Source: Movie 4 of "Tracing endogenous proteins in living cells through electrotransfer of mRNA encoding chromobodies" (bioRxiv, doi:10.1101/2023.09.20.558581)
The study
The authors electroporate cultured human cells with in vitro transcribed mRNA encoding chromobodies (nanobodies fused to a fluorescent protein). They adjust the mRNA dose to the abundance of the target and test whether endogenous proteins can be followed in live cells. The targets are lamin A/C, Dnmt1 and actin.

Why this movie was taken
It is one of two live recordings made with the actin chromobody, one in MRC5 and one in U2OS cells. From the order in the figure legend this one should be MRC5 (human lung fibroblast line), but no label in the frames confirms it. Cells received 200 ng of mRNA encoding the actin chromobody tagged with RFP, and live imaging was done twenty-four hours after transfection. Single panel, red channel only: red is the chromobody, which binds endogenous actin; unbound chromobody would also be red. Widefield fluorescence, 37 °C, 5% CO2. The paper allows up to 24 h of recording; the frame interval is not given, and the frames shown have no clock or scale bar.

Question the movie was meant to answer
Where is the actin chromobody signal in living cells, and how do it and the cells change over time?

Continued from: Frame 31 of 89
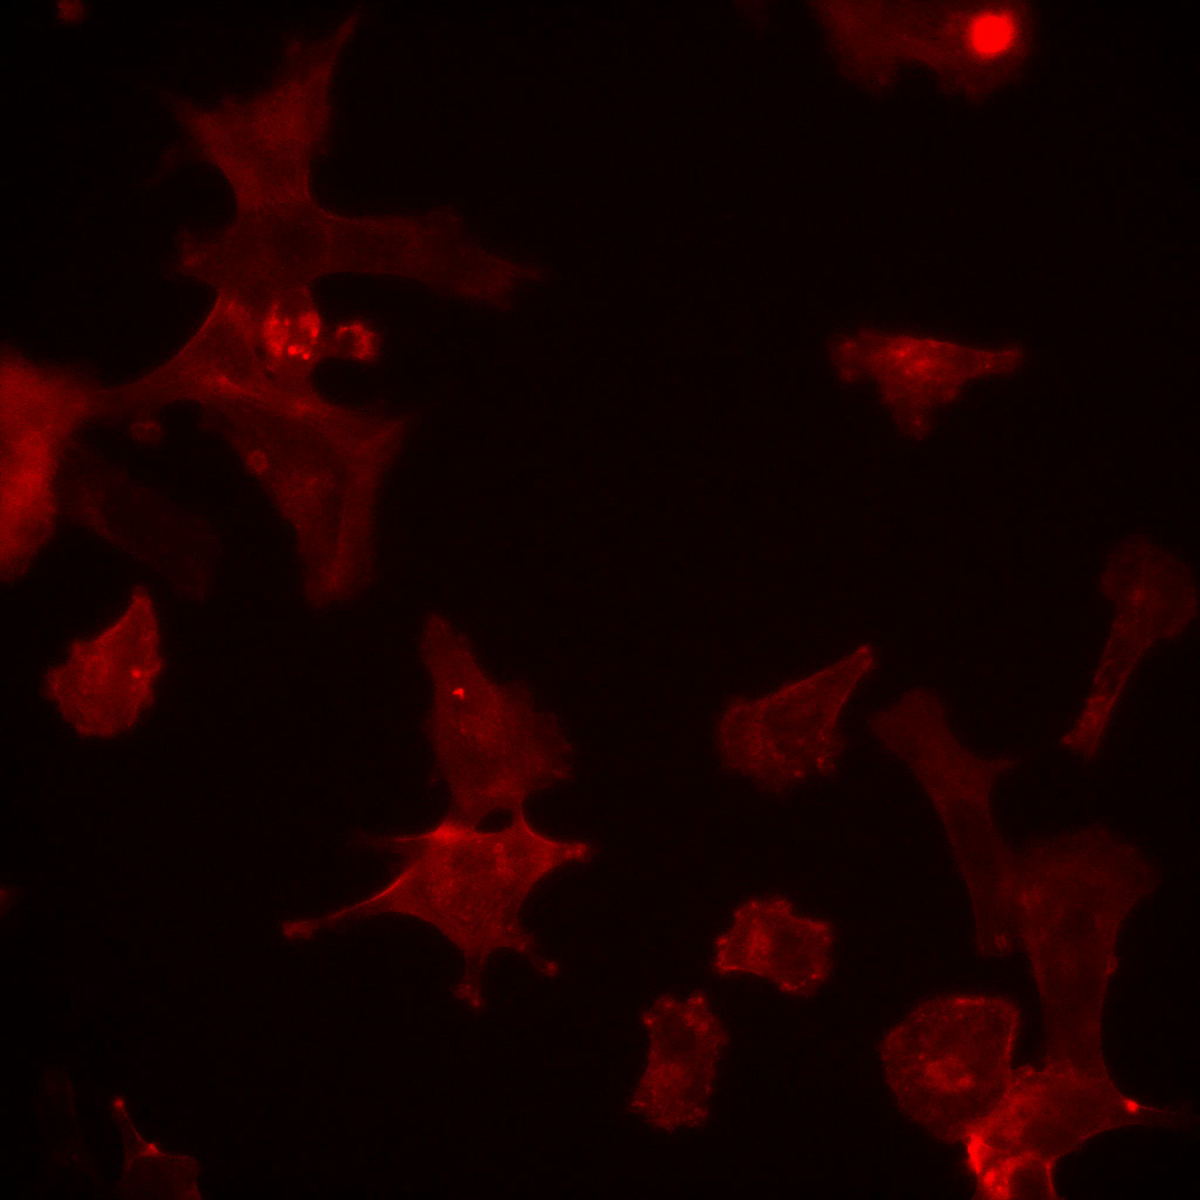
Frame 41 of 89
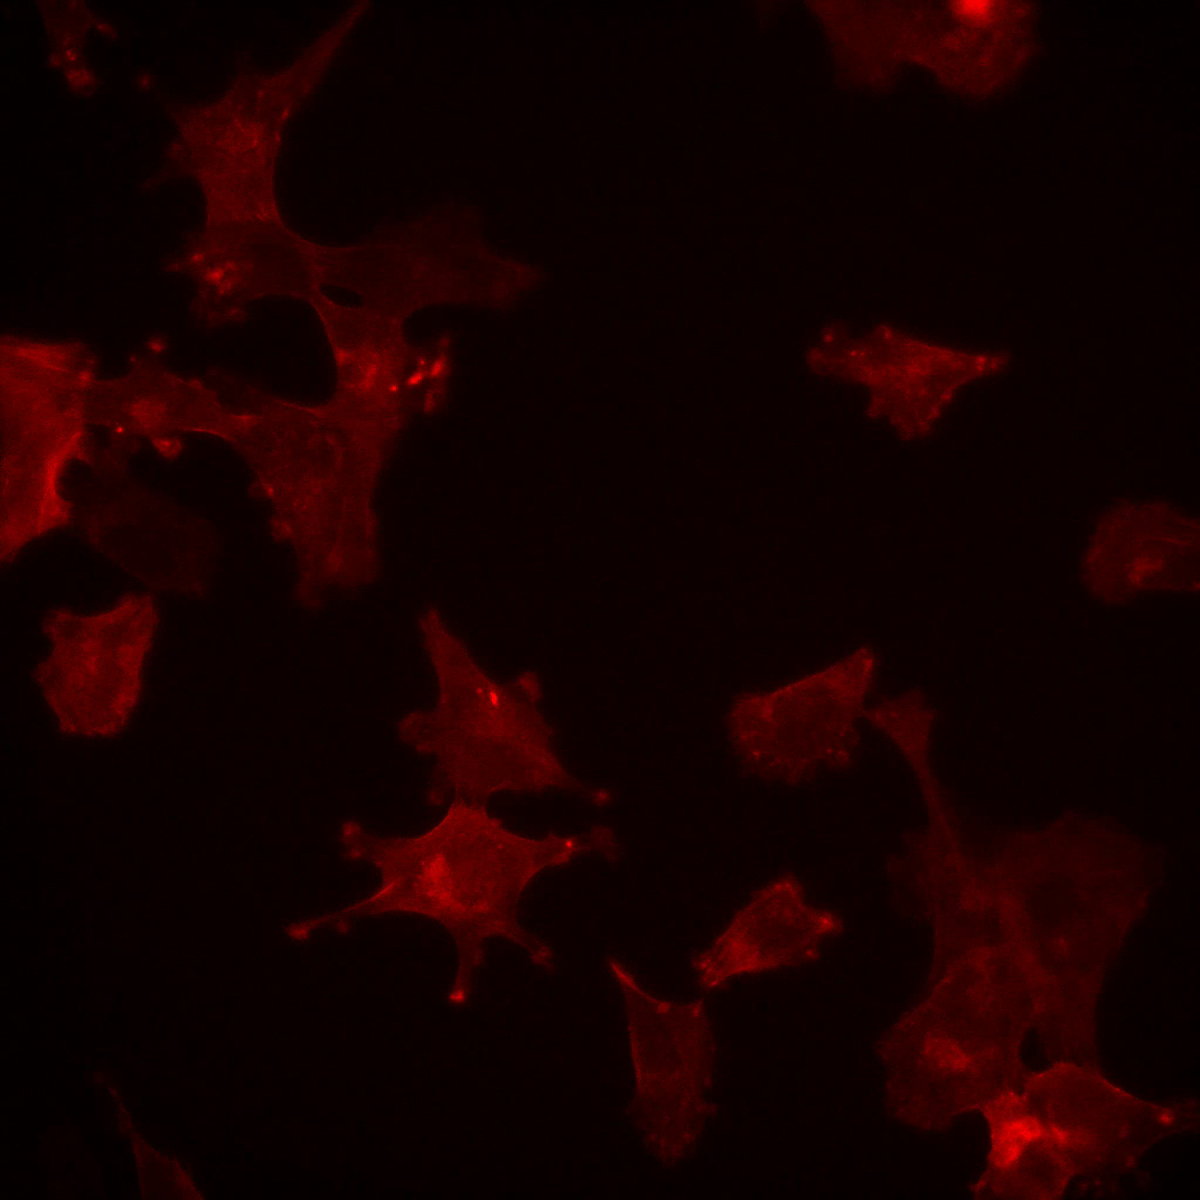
The upper left cluster is resolving its contacts under tension. A gap opens between the bright cell and the clump-bearing region and widens, then its left strand parts. The bright cell keeps its contact with the large cell at its left, while the clump-bearing body flattens into a bridge with a smooth, probably tensed edge. The clumps therefore seem to belong to a separate cell, not the bright one as I suggested. They move and change shape, and new spots appear along nearby margins, which favours ruffles or blebs over inert aggregates, though carried vesicles remain possible.

The dim cell at the right edge thins its tail, then abruptly loses it and becomes compact, as rear adhesion release with myosin contraction would do. At lower right, the round-edged cell loses its bright rim as it spreads, while the narrow cell above thins to a neck whose tip reaches the cell right of centre, the one that earlier lost its lower bridge. The star-shaped cell touches none of these and keeps its smooth edge, so its switched polarity is still holding. Fine linear bundles, probably stress fibres and seen before only in parts of this cluster, are now clear in the large left cell, although sharper focus helps to reveal them.

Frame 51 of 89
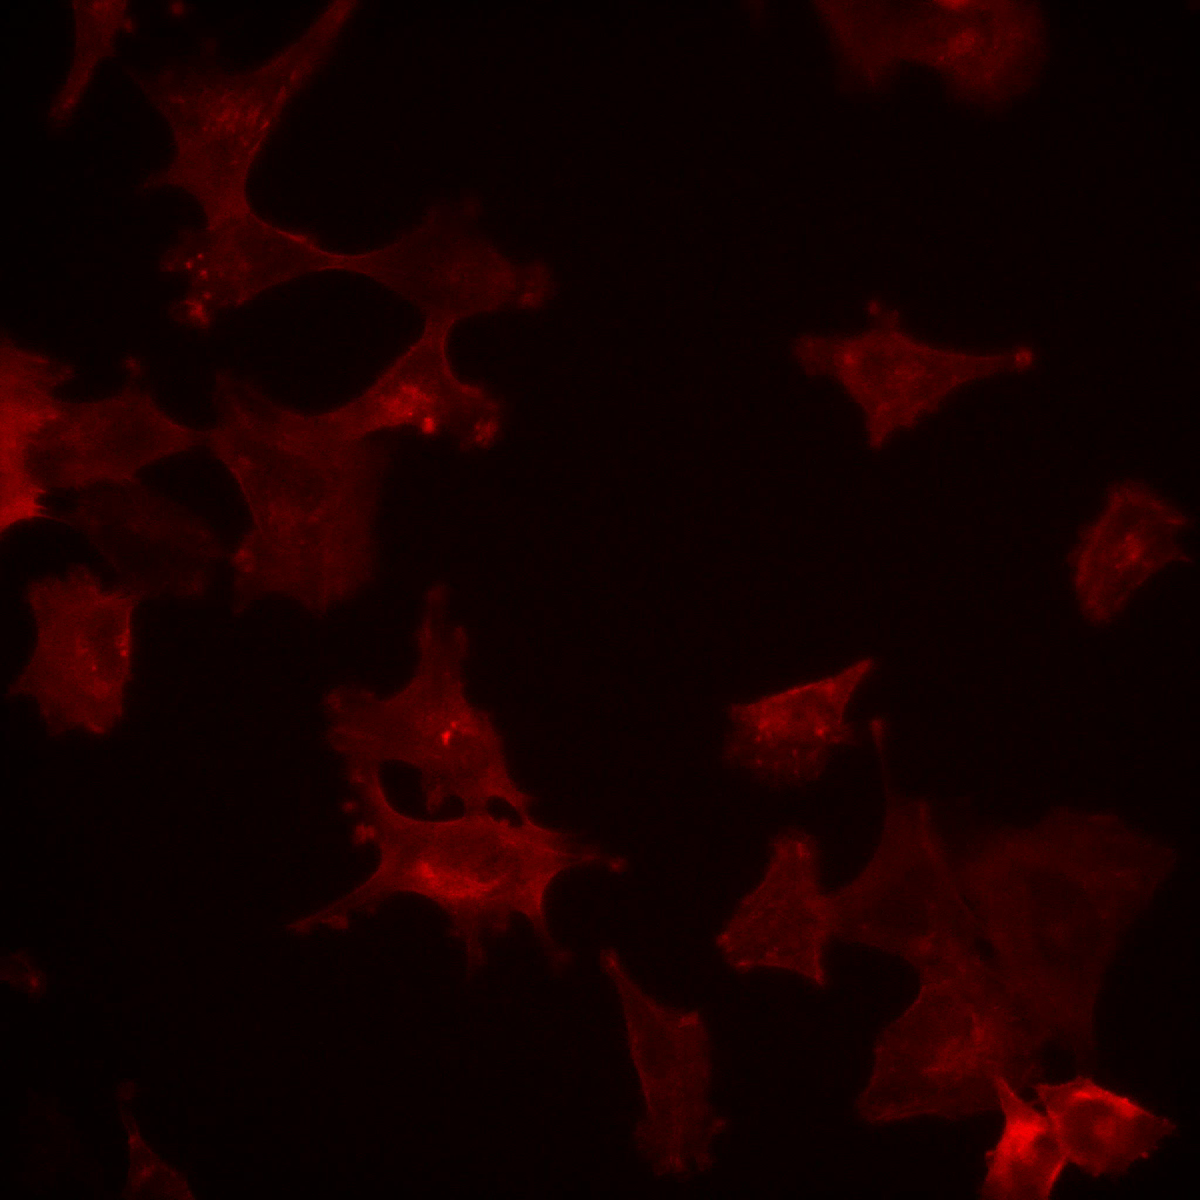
The cells keep reshaping their contacts, here both by tension and by spreading. In the upper left cluster, the strand beside the small hole gives way, so the two gaps merge. The clump-bearing cell then contracts, leaving a thin neck to its dim neighbour and supporting its identity as a separate cell. The multipolar cell does the reverse: it adds contacts with the cell above, and the enclosed gaps shrink as the margins spread.

At lower right, the narrow cell loses its touch with the cell right of centre, keeps only a thin spike, and joins a compact neighbour. The bright pair below pulls back and its margins sharpen, consistent with cortical contraction and thickening.

Spots at the left bridge largely vanish as that cell spreads smooth, favouring ruffles or blebs. A bright deposit inside the multipolar cell's upper neighbour persists, so it is probably a vesicle or probe aggregate. The upper-right round body leaves view, arguing against a local actin rise.

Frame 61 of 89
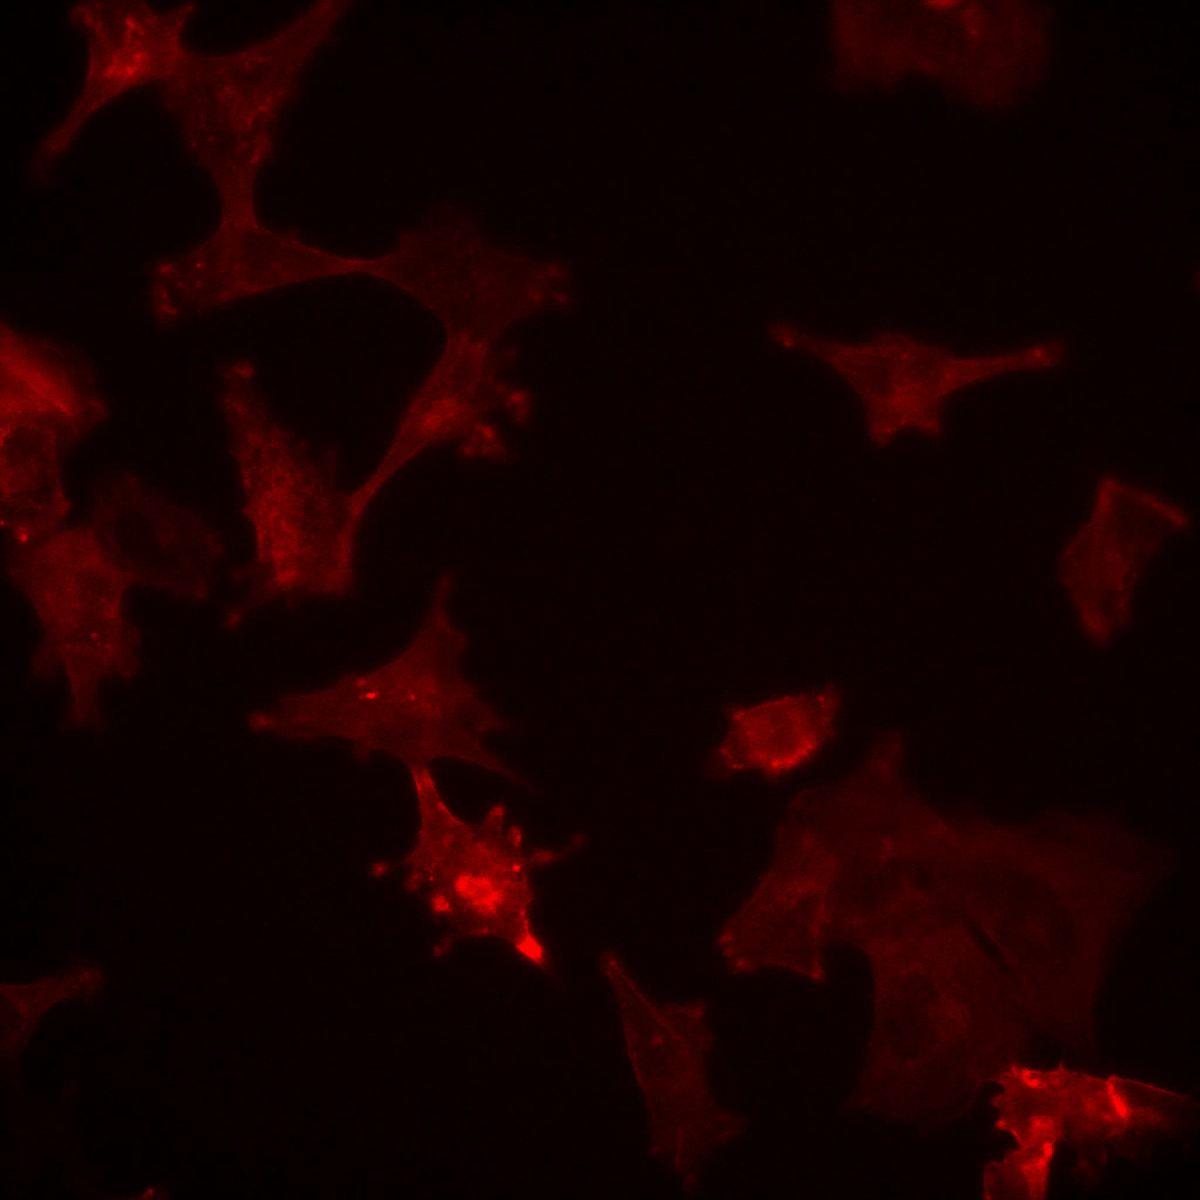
The bright lower-right pair enters mitosis almost together, so the sharpened margins I read as simple cortical contraction were probably early mitotic rounding. Both cells become smooth spheres with chromobody-rich rims and dimmer centres, then furrow within the same frame step and give two pairs of small round daughters that quickly respread with ruffled edges and bright contact lines. Such synchrony could mean they are sisters from an earlier division, but that is a guess: they entered view as separate cells and only later met, so their contact is no sign of kinship.

The multipolar cell shows the opposite of its earlier spreading. Its gaps narrow at first, then its contacts reduce to one strand and it contracts into a bright, knobbed body, probably through myosin pulling with blebs or collapsed ruffles. Its upper neighbour spreads while keeping the internal bright deposit.

In the upper left cluster, the left bridge thins and parts. The large triangular cell narrows, and its link to the clump-bearing cell becomes a taut tether. The compact cell right of centre loses its pointed tail late and brightens; retraction or mitotic entry could explain it.

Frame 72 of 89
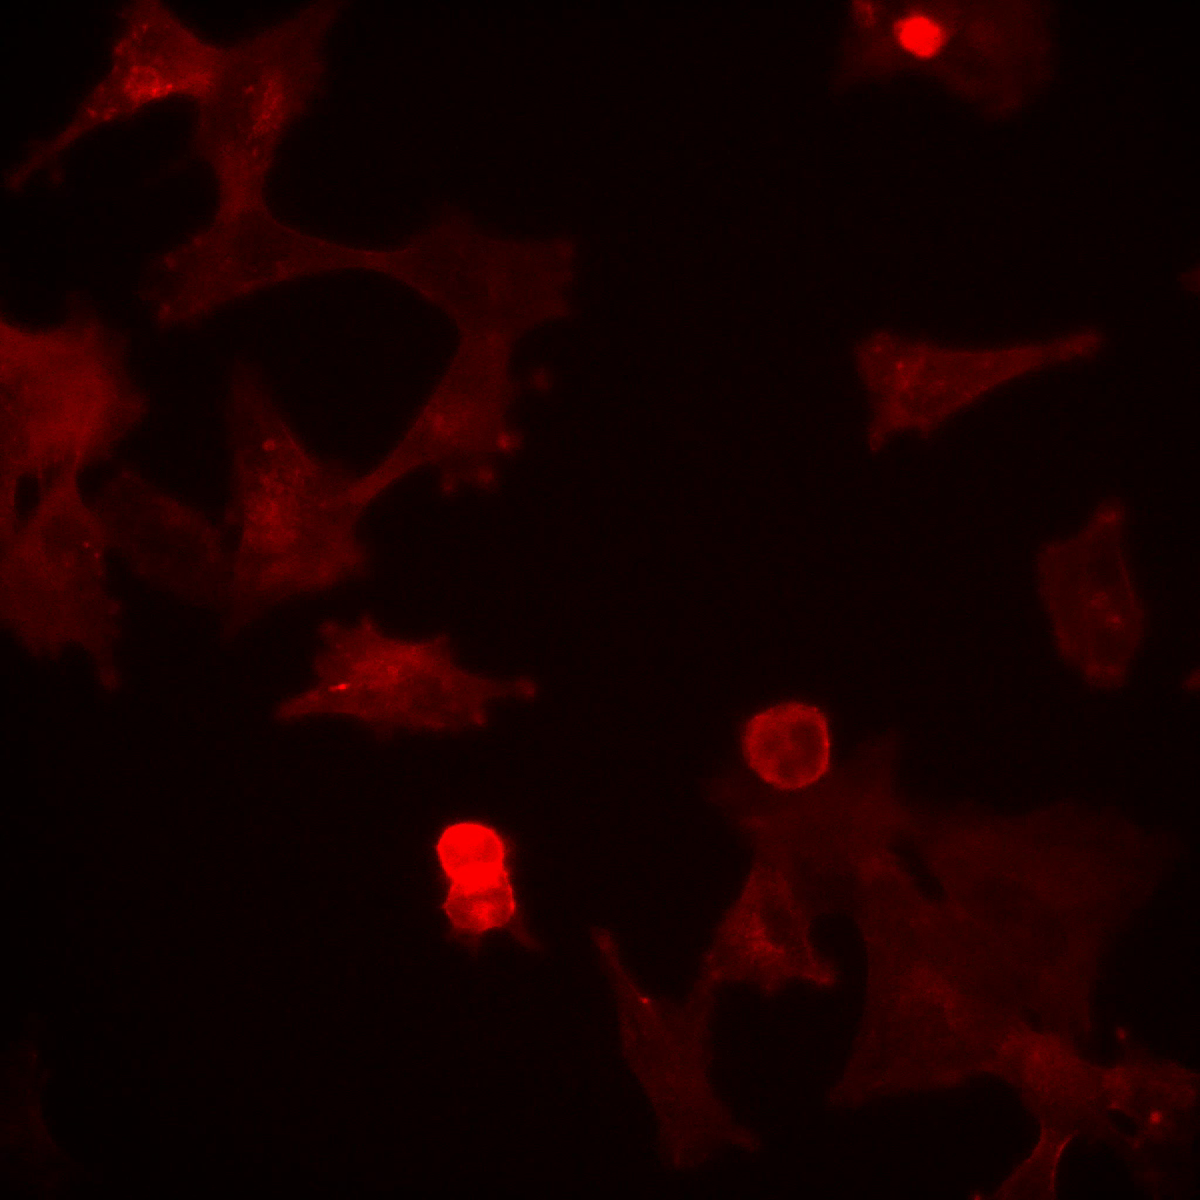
The multipolar cell goes through division, so the knobbed contraction I described preceded mitosis rather than being a simple loss of contacts. Its knobs first disappear as it smooths into a spindle, then it abruptly rounds up, leaving a thin chromobody-rich retraction fibre to its upper neighbour. That fibre breaks and is withdrawn before the sphere becomes two daughters with a bright interface, where ring actin and newly apposed cortices probably overlap. The sphere's intense signal largely reflects cell thickness, so it need not mean more actin. The upper neighbour narrows during this rounding and stays contracted after release, keeping its bright deposit.

The compact cell right of centre partly respreads, then rounds with a chromobody-rich rim and dimmer interior; mitosis is now likely, though no furrow shows. The lower-right daughters flatten and dim, as after the first division.

The two-armed cell abruptly retracts one arm and becomes wedge-shaped, probably after adhesion release. A bright round body again lies over the dim upper-right cell, possibly another rounded cell.

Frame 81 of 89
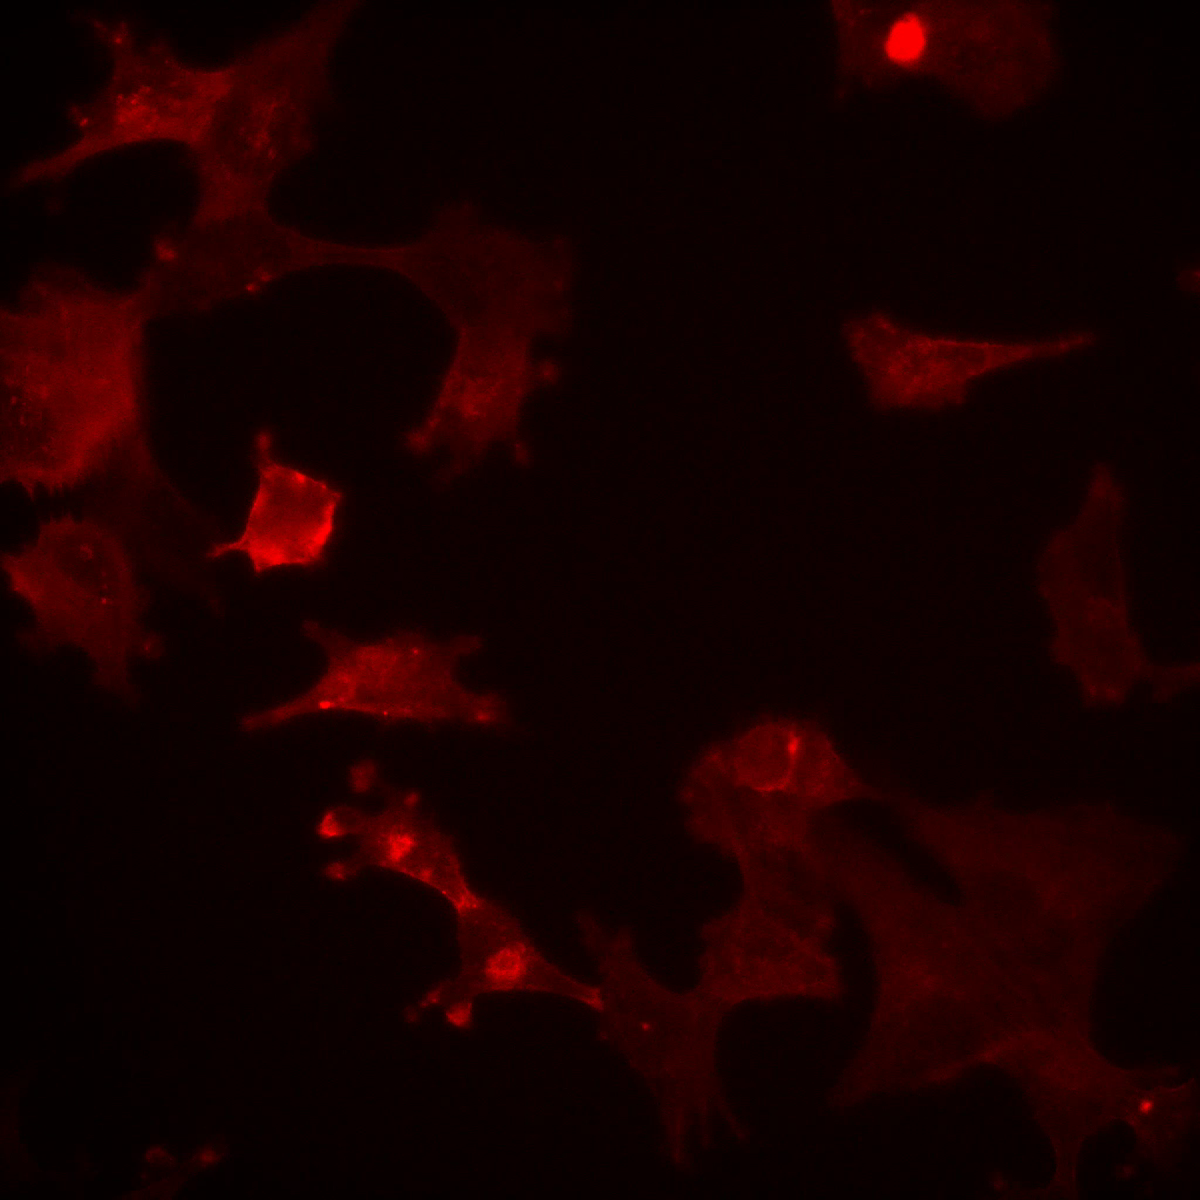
Another cell completes division, and the previous pair respreads. The round cell right of centre stays spherical for several frames, then appears as two daughters with a chromobody-rich interface, confirming mitosis. By the end they begin to flatten, one ahead of the other, onto neighbouring cells, keeping a bright line between them, probably residual ring actin plus apposed cortices.

The multipolar cell's daughters push out knob-tipped arms, mostly on the sides away from each other, and draw apart to a narrow waist with a bright spot, possibly bridge-associated actin. The knobs are probably ruffles or blebs at advancing tips. Both daughters dim as they flatten but keep a compact central signal, ring-like in the lower one; perinuclear or centrosomal actin, or thick cytoplasm around a small nucleus, could explain it.

The triangular cell in the left group loses its thinning strand and narrows at once, then within two more frame steps contracts sharply into a bright-edged body with short retraction processes. Recoil may start this, but the contraction continues after the release, so further adhesion loss with myosin contraction or early mitotic rounding fits better. The large left cell also separates from its lower neighbour, leaving a serrated, probably retracting margin.

